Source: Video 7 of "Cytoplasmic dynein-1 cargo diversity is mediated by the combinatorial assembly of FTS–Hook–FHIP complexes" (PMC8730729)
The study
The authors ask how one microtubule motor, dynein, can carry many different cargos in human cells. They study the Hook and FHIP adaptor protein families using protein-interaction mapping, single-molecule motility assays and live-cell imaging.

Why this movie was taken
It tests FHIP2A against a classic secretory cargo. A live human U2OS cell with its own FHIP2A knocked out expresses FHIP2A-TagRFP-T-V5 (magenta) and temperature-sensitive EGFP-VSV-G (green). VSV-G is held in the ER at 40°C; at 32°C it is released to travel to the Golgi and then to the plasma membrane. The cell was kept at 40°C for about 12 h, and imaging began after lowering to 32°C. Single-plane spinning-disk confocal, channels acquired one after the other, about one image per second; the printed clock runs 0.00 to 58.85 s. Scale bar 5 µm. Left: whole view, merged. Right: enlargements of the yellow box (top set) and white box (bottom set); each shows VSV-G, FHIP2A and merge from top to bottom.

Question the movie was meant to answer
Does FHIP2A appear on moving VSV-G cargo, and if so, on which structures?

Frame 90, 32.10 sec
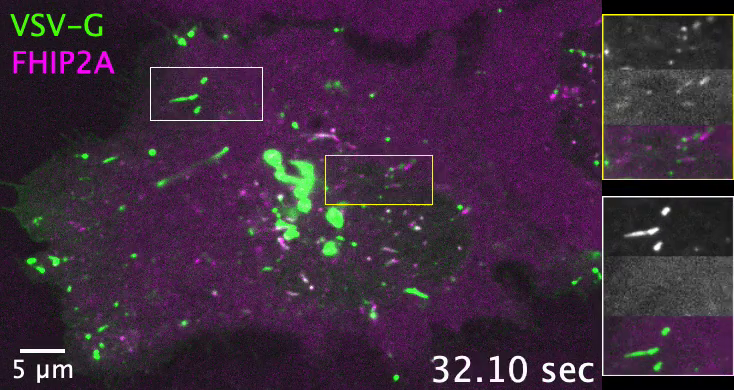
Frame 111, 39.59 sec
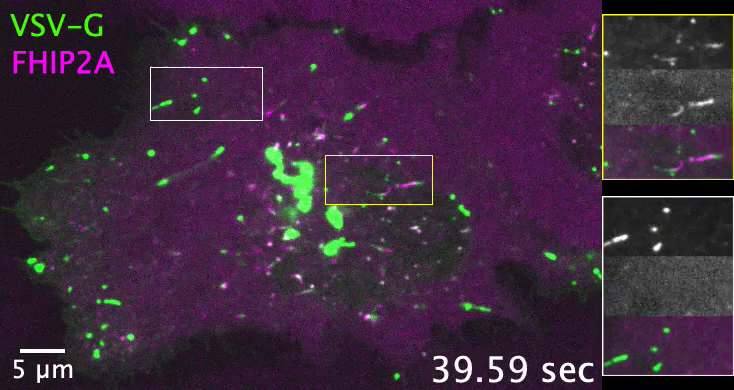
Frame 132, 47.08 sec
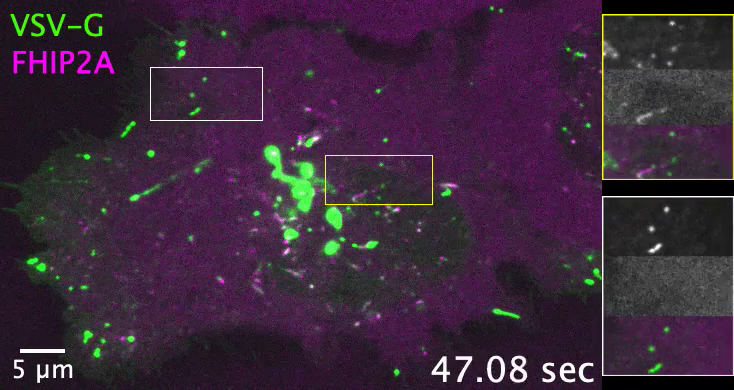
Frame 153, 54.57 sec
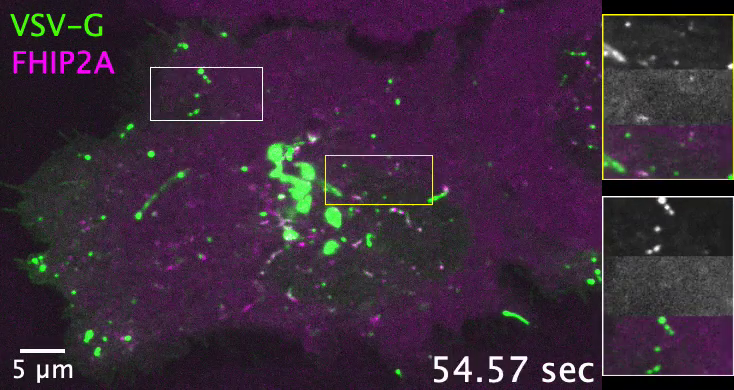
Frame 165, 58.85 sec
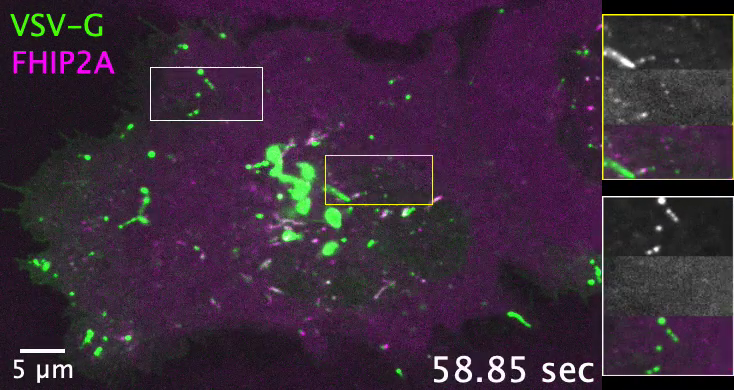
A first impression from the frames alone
A bright VSV-G carrier runs inward, lingers in an FHIP2A cluster and ends against the Golgi. Seen: a bright VSV-G piece beyond the upper Golgi at 38.5 s lies several µm nearer by 41.7 s, suggesting roughly 1–2 µm/s. It then sits in a cluster of FHIP2A pieces at 42.8–48 s, and VSV-G pieces lie against the upper lobe by 53.5–54.6 s. Identity between sampled frames is likely but not certain. The notes do not describe this route. Inference: a VSV-G-rich carrier may gain or meet FHIP2A before delivery to the Golgi, so bright does not always mean post-Golgi. Dynein could drive the fast part, but no motor is labelled.

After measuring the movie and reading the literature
Bright cargo pauses at adaptor cluster, reaches Golgi
In one cell, one bright packet of secretory cargo ran about 7 µm inward with no detectable motor adaptor FHIP2A on its body, paused about nine seconds in an adaptor-rich cluster that was already there, and then joined the outline of the Golgi; whether it fused, and what drove it, is untested.

What this cannot show comes first: there is no compartment marker, motor label, dynein block or unclipped green, and the full route occurs once in one cell.

The event itself is real. A bright VSV-G body is followed in every new image from 35.3 to 41.7 s. It runs 7.2 µm almost straight inward at 1.25 µm/s, and its gap to the upper Golgi falls from 9.5 to 2.3 µm. It pauses about nine seconds, then shares the outline of the upper lobe at 53.5-54.6 s.

During the run its body carries no detectable FHIP2A. Channel timing does not explain this: a search 3 µm ahead and behind found only a trailing FHIP2A spot, soon left behind, and the cluster itself. On arrival FHIP2A overlaps it, but the cluster was there for 20 s before and the overlap drops for two images before returning. 'Meets FHIP2A' is seen; 'gains FHIP2A' is not.

The first reader missed a likely prelude. A two-lobed bright piece sat at the same site from 16 to 23.5 s, left outward, blurred, became two, and one turned round to become this carrier. FHIP2A was faint there at 16-20 s, which counts against one constant cluster. A round trip would weaken a simple ER-to-Golgi reading and leaves a returning Golgi-derived carrier possible.

Fusion is unproven: as the protrusion vanishes, the lobe gains green, but so does the cluster, along a thin thread.

The paper describes FHIP2A-positive ER-to-Golgi tubules and very bright FHIP2A-free tubules leaving the Golgi. Tracking broadly agrees: most bright pieces move out (18 out, 2 in; 14-21 out, 2-6 in across settings). At the main threshold both inward pieces come to lie against FHIP2A membrane; the second then runs inward with FHIP2A at its trailing end and sheds it, without reaching the Golgi in the movie. Of 20 outward tracks 6 were ever adjacent to FHIP2A, but two against twenty, confounded by closeness to the Golgi, is no test.

Inward stop-and-go VSV-G motion with halts at stationary elements is known, at these speeds, and Rab1 recruits FHIP2A to ERGIC membranes. What is left is narrow: one exception, with one partial companion, to reading 'bright and FHIP2A-free' as post-Golgi. The decisive test is the same assay with ERGIC-53 and a TGN marker, unclipped green, and acute dynein inhibition.

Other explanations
(1) Golgi-derived carrier that left, reversed and returned. For: bright, FHIP2A-free, outward leg. Against: first brightened at the cluster, not seen to bud from the Golgi. About 0.33. (2) Overlap only, no FHIP2A gained. For: cluster there before and after; red on the body falls again at frames 126-129; the second inward piece sheds its FHIP2A-positive end. Against: FHIP2A puncta lie with the pieces nearing the lobe. About 0.6 as against true recruitment. (3) Different objects: run and pause below 0.1; pause to lobe about 0.15; outward leg to inward leg about 0.3. (4) Contact without fusion, or pull-back: about 0.35. (5) Endocytosed VSV-G: about 0.07, no evidence either way. (6) Artefact: bleed-through excluded (same bright body has background red in transit); channel lag excluded by a 3 µm search ahead and behind.

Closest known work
Nearest: PMC8750537 (opened in passages): states that ERGIC-53, RAB1 and tsO45-VSV-G elements move stop-and-go over long distances and stop at multiple stationary elements, and that a pericentrosomal RAB1 compartment communicates with the Golgi. Same behaviour; left as new is only that the stop is FHIP2A-positive while the body is FHIP2A-free during the run. PMC8730729 (source, opened in passages): two VSV-G classes, not this exception. PMC4021352 (opened in passages): tsO45-G carriers reach the Golgi at 0.2-3.1 µm/s, shorter tracks after dynein depletion; no FHIP2A. PMC12772502 (opened in passages): Rab1 binds FHIP2A on membranes, explaining dynein at the ERGIC; no VSV-G event in the passages. PMC6182704 (opened in passages): review of mobile intermediate-compartment elements; no FHIP2A in the passages. PMC11996680 (abstract only): KIF1C and the FHF adaptor, bearing on both-way motion.

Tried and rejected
Bleed-through and channel lag. Proof of fusion by photometry: clipped and ambiguous. FHIP2A gain in flight: not seen on the body. Direction count: 2 in, 18 out with a displacement filter; over five settings without it, 2-6 in and 14-21 out, so the ratio depends on threshold; at lower thresholds some inward tracks are FHIP2A-positive, and the tracker missed the dim outward leg. Fast FHIP2A-low inward windows belong to this carrier at four of five settings; at the fifth one belongs to the second piece. FHIP2A contact: 2 of 2 inward and 6 of 20 outward tracks were ever adjacent to bright FHIP2A, but n = 2 and closeness to the Golgi confounds it, so no statistical claim is made. A piece approaching at 30-34 s shrank near an FHIP2A spot; loss of focus explains it equally, not counted.

